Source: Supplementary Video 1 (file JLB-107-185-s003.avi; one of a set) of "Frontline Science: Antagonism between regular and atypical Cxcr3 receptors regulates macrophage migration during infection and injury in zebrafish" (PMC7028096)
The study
The authors compare wild-type zebrafish larvae with mutants lacking either of two Cxcr3 paralogs, Cxcr3.2 or Cxcr3.3, both expressed on macrophages, and test what each receptor does in macrophage behaviour during Mycobacterium marinum infection and after injury.

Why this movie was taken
It most likely belongs to the tail-amputation experiment, in which the caudal fin of anaesthetised 3-day-old larvae was cut and macrophages were filmed. Macrophages carry the mpeg1:mCherry-F reporter, shown here in a black-orange-white intensity scale; other tissue is unlabelled. It is a single panel of maximum projections (20x objective). The methods give one image per 60 s for 1.5 h after amputation, but this file has only 48 frames and no printed clock or scale bar, so its interval is uncertain. The genotype (wild type, cxcr3.2 mutant or cxcr3.3 mutant) and the position of the cut are not labelled.

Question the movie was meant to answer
How do macrophages in the injured tail move, how fast and in what direction, and what shapes do they take?

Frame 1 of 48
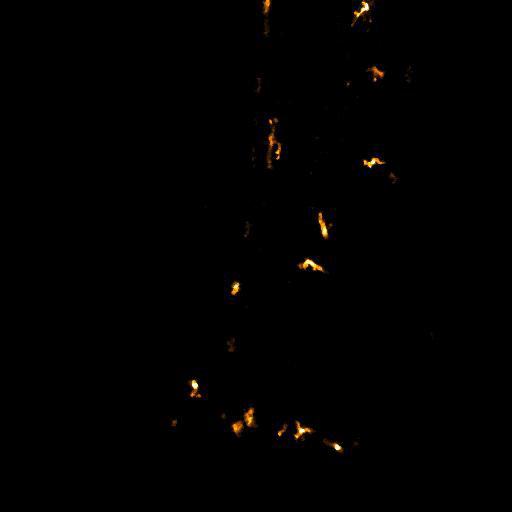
The macrophages here are the sentinel phagocytes of a 3-day-old larva's tail, seen through mpeg1:mCherry-F, a membrane-targeted reporter that should outline their processes as well as their bodies. In other zebrafish work, such cells patrol between epidermis, muscle and vessels. When the fin is cut, damage signals such as hydrogen peroxide and ATP, followed by chemokines, bias their actin-driven crawling toward the wound, where they clear debris. Cxcr3 receptors sense Cxcl11-type chemokines, and earlier work linked Cxcr3.2 to macrophage recruitment. The experiment asks how losing either paralog changes speed, direction and shape, but this fish's genotype is not given.

Roughly 15 to 20 macrophages are now scattered singly along the tail, and several of them form a loose, curved row across one end of the field. That row may mark the cut edge with early arrivals, but the tissue is unlabelled, so it could also be cells that already lived there. Shapes are mixed. Some cells in the row are compact, while one beside them extends three arms. Farther away, several are drawn out or branched, and one thin, long cell or chain probably follows a tissue boundary or vessel. Branching suggests active probing, but one frame cannot show who is migrating.

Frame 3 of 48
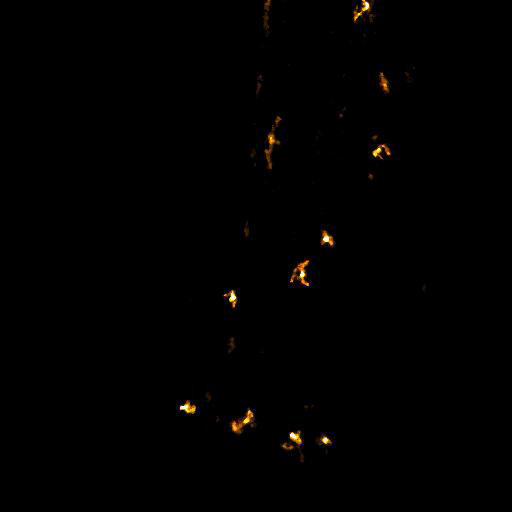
Macrophages are crawling by an extend-and-contract cycle, and several of them step toward the curved row. The clearest case is the cell just before one end of the row. It first stretches a long process toward the row, then draws its body up into a compact shape farther along. This probably reflects actin pushing out the front, followed by actomyosin contraction pulling in the rear. In mid-tail, the rod-shaped cell shortens mostly from its far end, while the arched neighbour puts out a new arm toward the row and shifts its body that way, ending with several arms. A third, compact cell also advances and sprouts short processes.

The bias is not universal: one branched cell farther away shifts slightly in the opposite direction. Within the row, a pair of cells stays put while others reshape or slide along it, as if locally probing. The long cell or chain holds its position and loses a side branch. These steps fit wound attraction, but two intervals cannot separate that from patrolling.

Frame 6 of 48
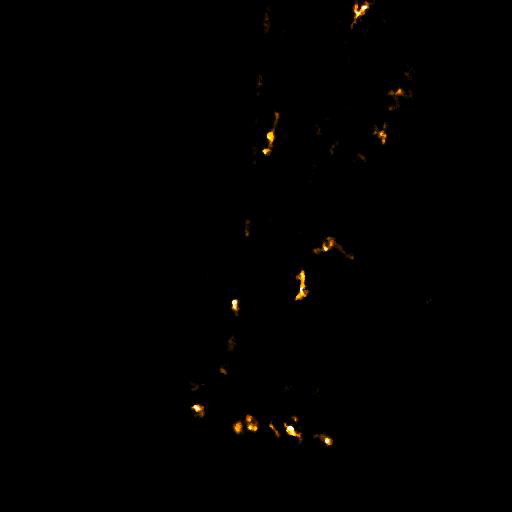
Single macrophages are now polarising toward the row, while cells within it mostly rearrange locally. The three-armed mid-tail cell shows this best: it gives up its side arms, extends one process toward the row, then moves its bright body into it. This suggests that one actin-rich front has won over competing ones. Its compact neighbour also withdraws side processes and takes a small step that way. The cell behind them instead spreads two long arms with little net travel, as if still sampling.

In the row, the joined pair resolves into two rounded bodies that stay close together. A small body appears beside them, slides along the row and stretches thin; it could be a separate cell entering the imaged depth or a shed fragment. The end cell shifts inward along the row. Farther away, one cell moves away from the row, and the long cell draws in its row-facing end, so attraction is not uniform. The row holds cells locally, but whether it marks the wound remains unproven.

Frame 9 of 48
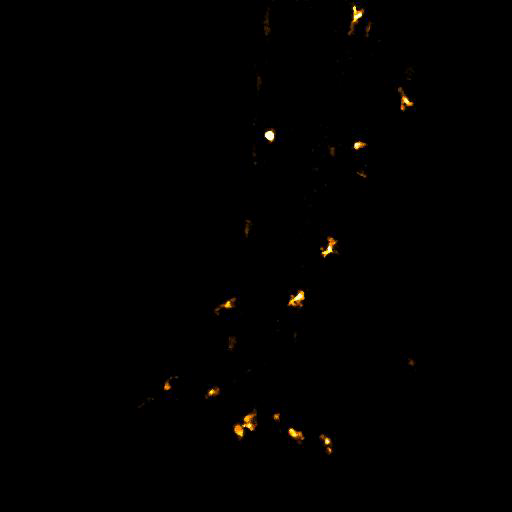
The macrophages now differ sharply in behaviour: one stops and rounds up while others keep stepping toward the row or turn sideways. The long cell draws in both ends around a body that does not move, ending as one bright ball; this makes a single cell likelier than a chain. Actomyosin contraction or loss of adhesion could do this, perhaps before a new direction is chosen, though rounding for division or death cannot be excluded.

The leading mid-tail cell pulls in its rear while its front gains little, so its body still shifts toward the row by about one rounded-cell diameter, as much as in the previous three frames. Its compact neighbour sprouts arms, then stretches sideways, and the cell behind them retracts and regrows its arms. Farther away, a branched cell becomes compact as it moves mostly sideways, slightly toward the row.

At the row's end, one cell elongates and lifts a little toward mid-tail, yet keeps edging along the row toward the rounded pair. Two dim bodies, probably thin or deeper macrophages, travel quickly past it in the opposite direction. The rounded bodies stay together. So traffic through the row runs both ways, but the bright cells are not leaving it.

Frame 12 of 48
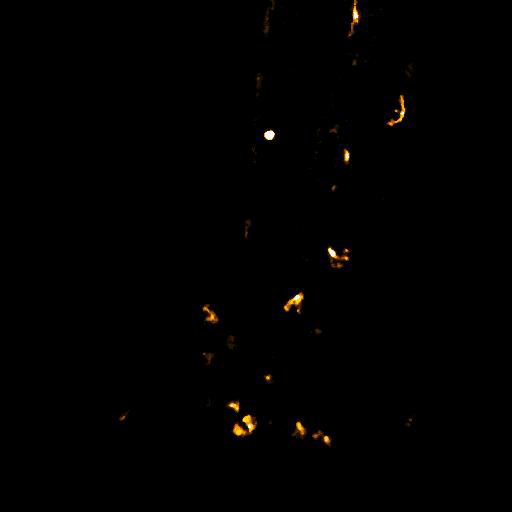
Macrophages keep edging toward the row, but each at its own pace. The end cell that had lifted off the row settles back as it continues inward, stretches toward the rounded cluster and stops beside it, perhaps following a short-range cue from the cluster or the tissue there. Dim cells behave differently: one that had travelled outward reverses into mid-tail, and a small round body leaves the row in that direction too. These paths look like exploratory patrolling.

Farther away, movement toward the row continues. One compact cell becomes a short rod as it advances. Another first contracts, then stretches into a long arc with its leading end toward the row, and two small faint bodies drift the same way.

The leading mid-tail cell forks into two row-facing arms without advancing, and the cell behind it throws thin arms sideways, as if competing fronts have not resolved. Their compact neighbour, by contrast, crawls obliquely, partly sideways and partly toward the row. The bright ball stays round and still, neither dividing nor fragmenting, so its fate remains open.

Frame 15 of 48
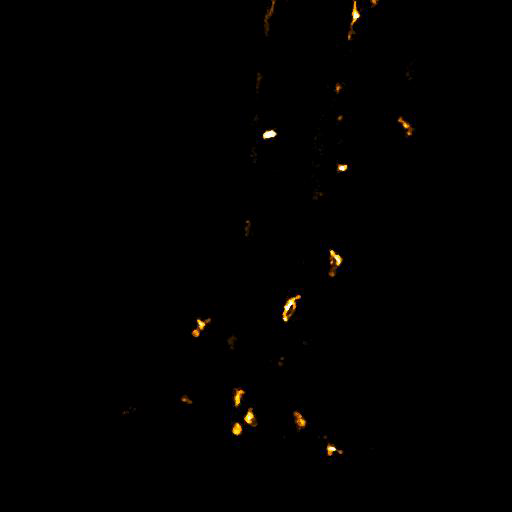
The bright ball is the cell to watch: after staying round, it lengthens crosswise to its original long axis without leaving its place. Rounding followed by elongation would suit a dividing macrophage entering anaphase, but no cleavage furrow is visible. A cell simply spreading again after contraction would look similar, so two daughters are needed to settle it.

In mid-tail, the leading macrophage resolves its fork into one stretched body with its front nudged toward the row, then forms a loop around a dark gap. It may be enclosing debris, holding a large vacuole, or passing an obstacle. The cell behind it draws in its side arms before sending one toward the row, as if one front has finally won.

The row cluster loosens: the three bodies briefly crowd, then separate, and the newcomer stretches back toward mid-tail. Meanwhile, a dim cell moves toward the row and the opposite end cell pushes outward, so traffic still runs both ways.

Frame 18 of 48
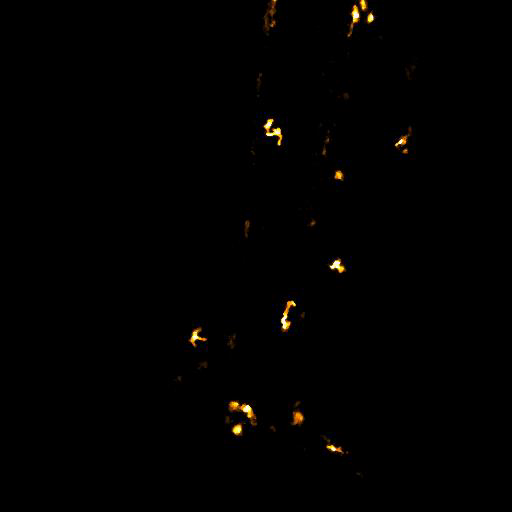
The bright ball breaks its rounded shape as it starts to spread again. After its crosswise stretch it pushes out one arm, then several, and by now it is an angular zigzag with two bright masses joined by a narrow strand. That is what two respreading daughters still held by a bridge would look like. A single macrophage resuming actin-driven probing after a contractile pause could look similar, so division stays open until the masses part or merge.

In mid-tail, the leading macrophage closes most of its loop, extends a row-facing front and shifts its brightest mass into it, leaving a hooked rear. A stable vacuole now looks unlikely; merging arms or an obstacle fits better. The cell behind it withdraws its row-facing arm and becomes compact, so that front had not won after all. The cell to the side stretches quickly along the tail, then contracts and re-branches a little nearer the row.

The cluster's newcomer also withdraws its outward process and rejoins a neighbour, while two dim cells leave the row's flank for mid-tail. At the far end, a bright cell enters the field. Local retention and two-way patrolling thus continue together.

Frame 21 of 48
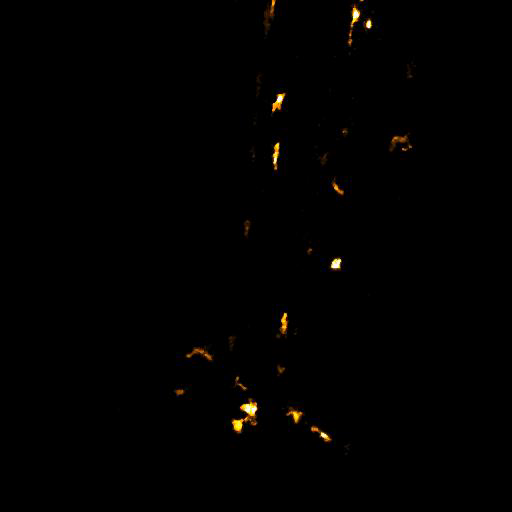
The bright ball now looks like a macrophage that divided. Its angular body resolves into two elongated pieces that barely touch, then into two separate cells that crawl apart along the tail axis, one toward the row and one away. Rounding, crosswise elongation and now separation fit mitosis, with the angular shape being two respreading daughters still joined. Without a nuclear label, two tightly apposed cells parting remains possible. Their opposite paths suggest that leaving a shared site, not one tail-wide cue, sets their direction.

The leading mid-tail macrophage straightens and draws in its hooked rear while its front gains little. The cell behind it loses its arms and becomes compact, whereas the side cell contracts, then spreads a thin arch slightly nearer the row.

In the row, one cluster cell reaches across to its neighbour, leaving a thin link, and the end cell moves inward. A faint body meanwhile drifts back toward mid-tail, so traffic remains two-way.

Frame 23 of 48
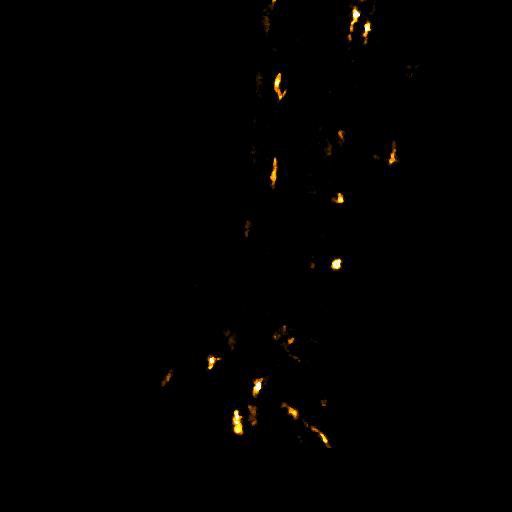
The presumed daughters keep crawling apart along the tail axis, and the gap between them widens. The one nearer the row stays a slim spindle, while its sister forks, then curves as it moves away. This persistence supports separate cells, and probably mitosis, while their opposite headings still argue against one dominant tail-wide cue.

The row cluster breaks its contact. One bright macrophage lengthens and pulls back toward mid-tail, its partner stretches in place, and a dim body remains between them. Retention there is therefore temporary, probably through reversible adhesion.

The leading mid-tail macrophage dims and spreads into faint patches and a thin strand as a small body reaches it from the row side. Flattening or movement out of depth would explain this, but fragmentation is possible; whether a continuous cell reappears will help decide.

Meanwhile, the arched side cell contracts into its row-facing end, and two farther cells become compact while advancing. The bright compact cell behind the leader stays put.

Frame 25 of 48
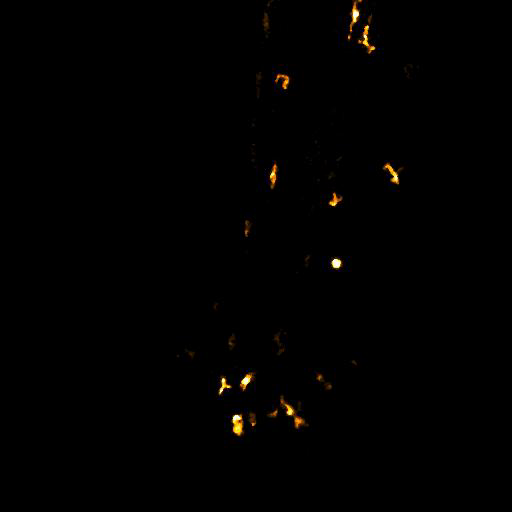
The bright compact mid-tail macrophage has withdrawn its last irregularities and become a smooth, stationary ball. This resembles the earlier presumed mitosis, so it may be entering division, but a contractile pause or dying cell would look similar; two daughters would decide it. The leading macrophage just ahead loses its small bright spot and stays as faint patches. No continuous cell reappears, so loss from the imaged depth and fragmentation both remain open.

Near the row, contacts reform as quickly as they broke. The outer end cell shortens and crawls inward until it touches or overlaps its neighbour, which sends an arm toward mid-tail. The compact macrophage that began in mid-tail, and later stretched and arched along the side, now reaches the row's flank. It speeds up and branches beside the bright cell that had left the row, having covered about ten rounded-cell diameters along the tail since the first frame. That sustained journey favours a directional cue over aimless patrolling.

The presumed daughters' separation slows: one holds its place while its sister curls into a hook, suggesting a change of front. Farther away, a side cell forks and advances rowward, and another extends a branched front that way.

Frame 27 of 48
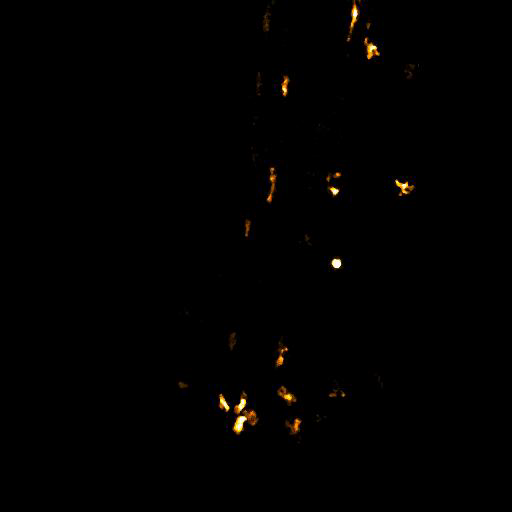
Macrophages are gathering at one end of the row, and one of them is a new arrival from mid-tail. The compact cell that has crawled down the side since the start loses its side arm and enters the cluster's edge. The bright cell that was pulling away lengthens, turns and crawls back. A dim body beside the row cell brightens and touches it, so four cells now crowd one spot. A wound signal, a short-range cue from the cluster or shared debris could explain this, but no cut or cargo is labelled. Farther along the row, two touching cells separate, one edging toward mid-tail.

Where the leading mid-tail macrophage had faded to patches, a brighter, continuous body reappears and moves rowward. If it is the same cell, flattening or a depth change is likelier than fragmentation.

The presumed daughters no longer oppose each other: one extends a thin rowward process while its hooked sister straightens and contracts slightly that way. A side cell spreads new arms rowward, but the compact one nearby retreats. The smooth ball stays unmoved and unfurrowed, leaving division unresolved.

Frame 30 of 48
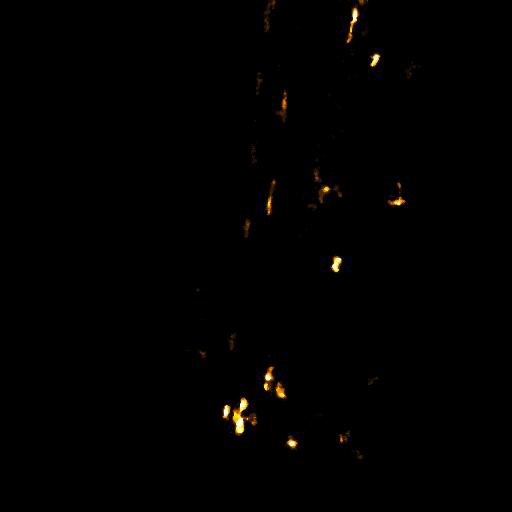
The smooth mid-tail ball now appears to be dividing. It first lengthens along the tail axis, then pinches at its middle and becomes two bright lobes, as expected when chromosomes separate and an actomyosin ring draws in the membrane. This furrow makes a contractile pause or death unlikely and strengthens the earlier presumed mitosis, although the lobes have not yet parted.

Rowward movement strengthens elsewhere. Both presumed daughters shift that way, and a side macrophage broadens a front crosswise while trailing a thin rear. A farther branched cell withdraws its arms and advances as a compact rod. The leading mid-tail macrophage advances too, bending until it nearly reaches a neighbour that barely moves.

The four-cell cluster persists, but its contacts change: one bright cell sends a thick arm to its dim neighbour, then withdraws it to a faint link. Nearby, another row cell and dim bodies continue outward, so the row still looks more like a gathering zone than a fixed boundary.

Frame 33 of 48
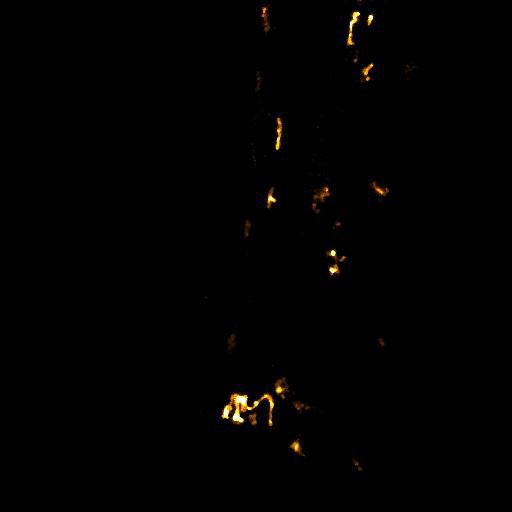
The mid-tail ball has completed division: its two lobes hold together, spread short processes, then part along the tail axis as two bright bodies. This is the movie's clearest mitosis, with the daughters resuming actin-driven probing as soon as they separate; a faint piece between them may be a leftover bridge or a process.

The leading mid-tail macrophage touches its row neighbour, then forks into two arms that lengthen into one very thin arch. One arm appears to reach the cluster while the other points along the tail axis into a gap in the row, probably two competing fronts stretching one cell. A cluster macrophage also curls an arm across to its outer neighbour, tightening the group and favouring a local cue or adhesion. A dim cell moves quickly inward along the row.

Farther away, the earlier presumed daughters close their gap: the nearer one contracts and sprouts a side arm, while its sister shortens, then extends rowward. The compact rod also advances and branches, but the side macrophage withdraws its rear and shifts sideways, so attraction stays uneven.

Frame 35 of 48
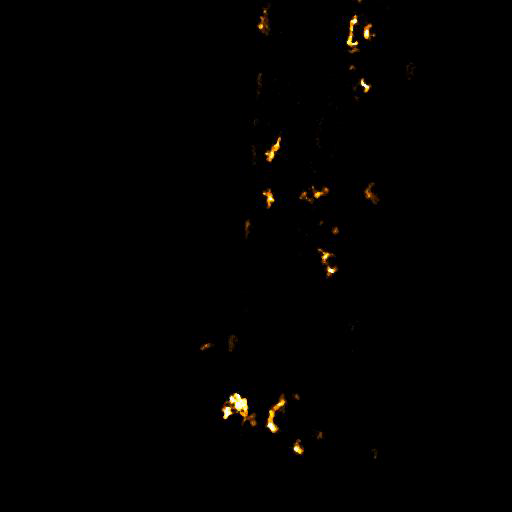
The leading mid-tail macrophage has arrived: it settles into the gap in the row, some fifteen rounded-cell diameters along the tail from where it began. Its arch resolves as it releases its arm to the cluster, thickens the arm in the gap and moves its brightest mass into that end. Contraction probably pulled the losing arm free, so contact with the cluster did not hold it. Its neighbour shifts toward it until the two overlap, making the cell's rear hard to separate from the neighbour. The cluster draws in an outward leg and tightens into a compact mass, which still fits local adhesion or a shared cue.

The new mitotic daughters quickly lose their roundness and respread. Their curved processes now nearly bridge the gap, resembling the angular stage of the earlier presumed division and strengthening that reading.

Farther away, the slim earlier daughter crawls rowward and broadens its front while its sister stays put, narrowing their gap. Two compact cells at the far end also advance, but a side macrophage spreads crosswise into patches and a dim body travels sideways from another, so rowward bias remains partial.

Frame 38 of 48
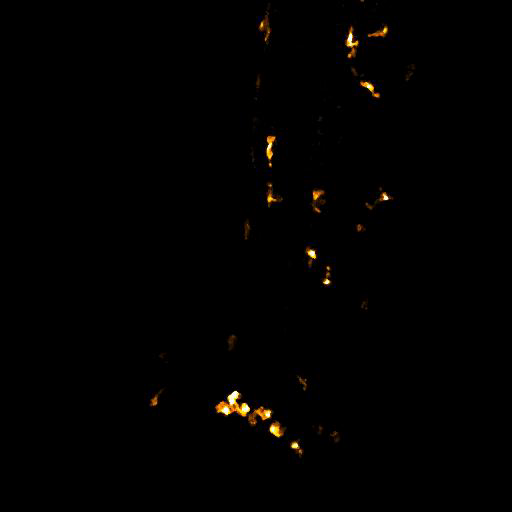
The cluster loosens without dispersing, so its macrophages are separate cells held by changeable contacts. The compact mass opens into an arch around a dark gap, then resolves into three linked bright bodies. The gap is short-lived, which fits shifting contacts better than a stable shared vacuole, although unlabelled debris cannot be excluded. Beside it, the stretched macrophage and its overlapping neighbour round up and part. One moves back to touch the dim cell at the cluster's edge, but their overlap hides which it is. The row is now an almost continuous chain, again suggesting a local cue or adhesion.

The new mitotic daughters diverge: one rounds into a compact body and shifts sideways, while the other thins and carries its bright mass rowward. Their near-bridge was therefore temporary.

A dim macrophage runs quickly past the cluster's outer flank to the row's level, far outpacing its bright neighbours. Farther away, the earlier daughters extend processes toward each other, while two side cells head away sideways, so direction still varies from cell to cell.

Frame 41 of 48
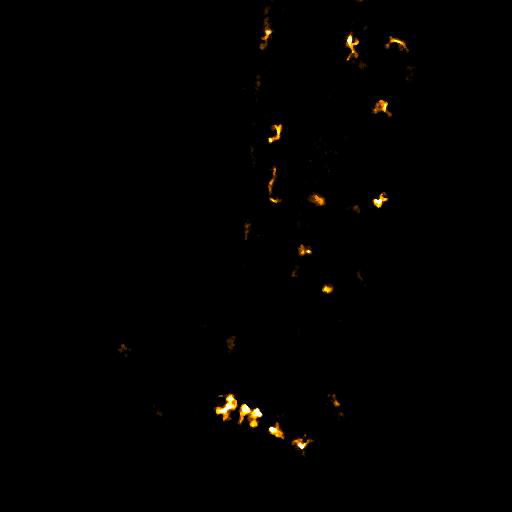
The cluster's macrophages trade partners rather than disperse. One bright cell stays linked to the outer pair at first, then parts from it and keeps touching its inner neighbour, where the once-dim cell has brightened. The near-continuous chain thus breaks into two knots plus two singles, one of which spreads several short arms. Such switching favours weak, reversible contacts over fusion, although a local cue still seems to keep the cells there.

The earlier presumed daughters do not meet. One lengthens a thin process toward its sister from an almost fixed row-facing foot, but the sister withdraws its row-facing end, branches and hooks away from the row. Of the newer daughters, one pulls in its beaded rear and rounds up slightly nearer the row, while the other spreads, then becomes two-lobed. The faint body beside it could be a shed fragment or another cell.

Farther away, a side macrophage advances steadily rowward through V and arched shapes, whereas a dim cell at the opposite flank runs outward, so guidance remains uneven.

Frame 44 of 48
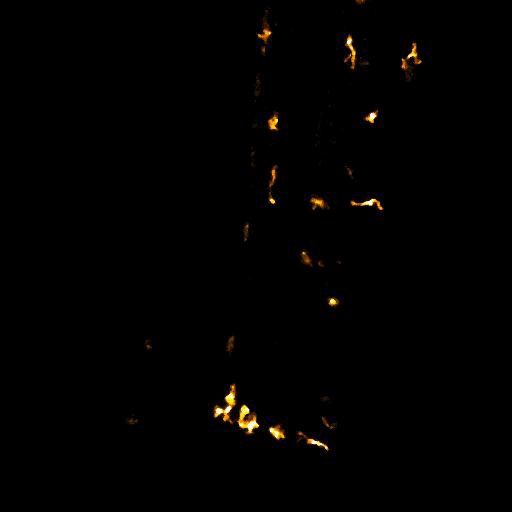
Macrophages away from the row advance by short extend-and-contract cycles, while those in it still rearrange locally. The newer daughter nearer the row shows a full cycle: it flattens and dims as it sends out processes, then gathers into a bright ball farther rowward. Its sister loses its two lobes and lengthens that way, so its lobing was probably only a shape change, not another division. A farther side cell also contracts as it advances.

The earlier daughters separate further. One swings an arm sideways, then withdraws it into a compact body slightly farther from the row, while its sister keeps its row-facing foot anchored.

One side macrophage changes fastest, stretching crosswise as it appears to touch a faint neighbour. A faint body then moves away from the row, suggesting brief contact, though overlap could mislead.

In the row, one knot tightens and the other sends a process toward mid-tail. The end cell crawls outward as a dim cell approaches it, while two dim cells on the opposite flank travel in opposite directions.

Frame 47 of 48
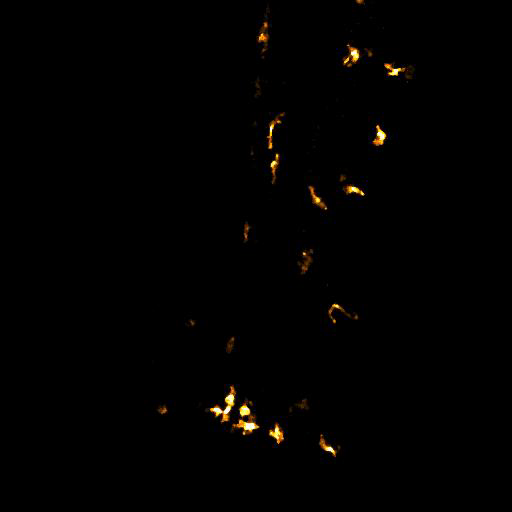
The earlier daughters turn back toward each other. The rowward one finally frees the foot that had stayed anchored. It first thins into a beaded strand, then gathers its bright body near its sister, which extends until only a small gap remains. Loss of adhesion followed by rear contraction would explain this, and the reversal away from the row again argues against one dominant cue.

Of the newer daughters, the nearer one unrolls from a ball into a thin arch, ready for another extend-and-contract cycle. Its sister joins up with the small pieces beside it, then fades to patches, so those pieces were probably its own processes.

Two far side cells still advance rowward, whereas the crosswise-stretched one contracts within one frame, branches and shifts away from the row.

In the row, one knot holds while the other's two cells nearly part, and the end cell withdraws its rear as it moves outward. The dim cell approaching it veers back inward, and another dim cell closes on the cluster. Local retention thus persists alongside uneven, cell-by-cell guidance; wound attraction remains plausible but unproven.

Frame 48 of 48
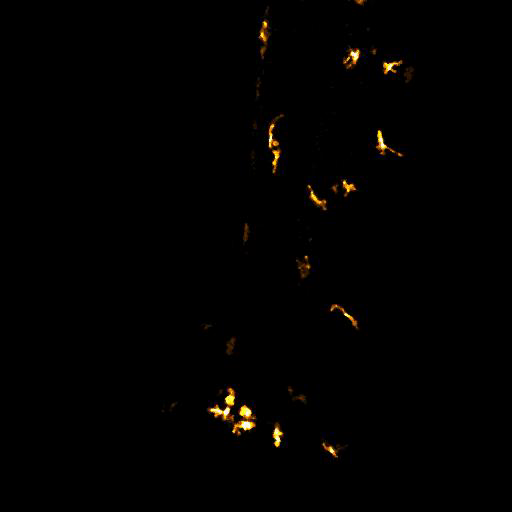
The earlier daughters, which had turned back toward each other, now almost meet. The one nearer the row pulls in its trailing end, and a small, ring-like body appears in the remaining gap. It could be a curled process tip or a membrane-lined vesicle; one frame cannot show transfer or fusion.

The newer daughter nearer the row withdraws the hooked arm of its arch and straightens into one rowward process, again letting one front win. Its sister stays dim and patchy. Among the side macrophages, one slims and throws out a long, thin arm, while another contracts from a stretched body into a compact, branched one.

The row's two knots persist, its single cell lengthens along the tail axis, and dim cells on the flank still move fastest.

The movie thus ends with two probable divisions and an uneven but net movement toward the row. Two mid-tail macrophages have joined it, several cells behind them lie nearer to it than where they were first seen, and the row is more crowded. This makes the row's end the likely wound side, although no cut is marked. Without a genotype, the movie cannot show what either Cxcr3 receptor contributes.

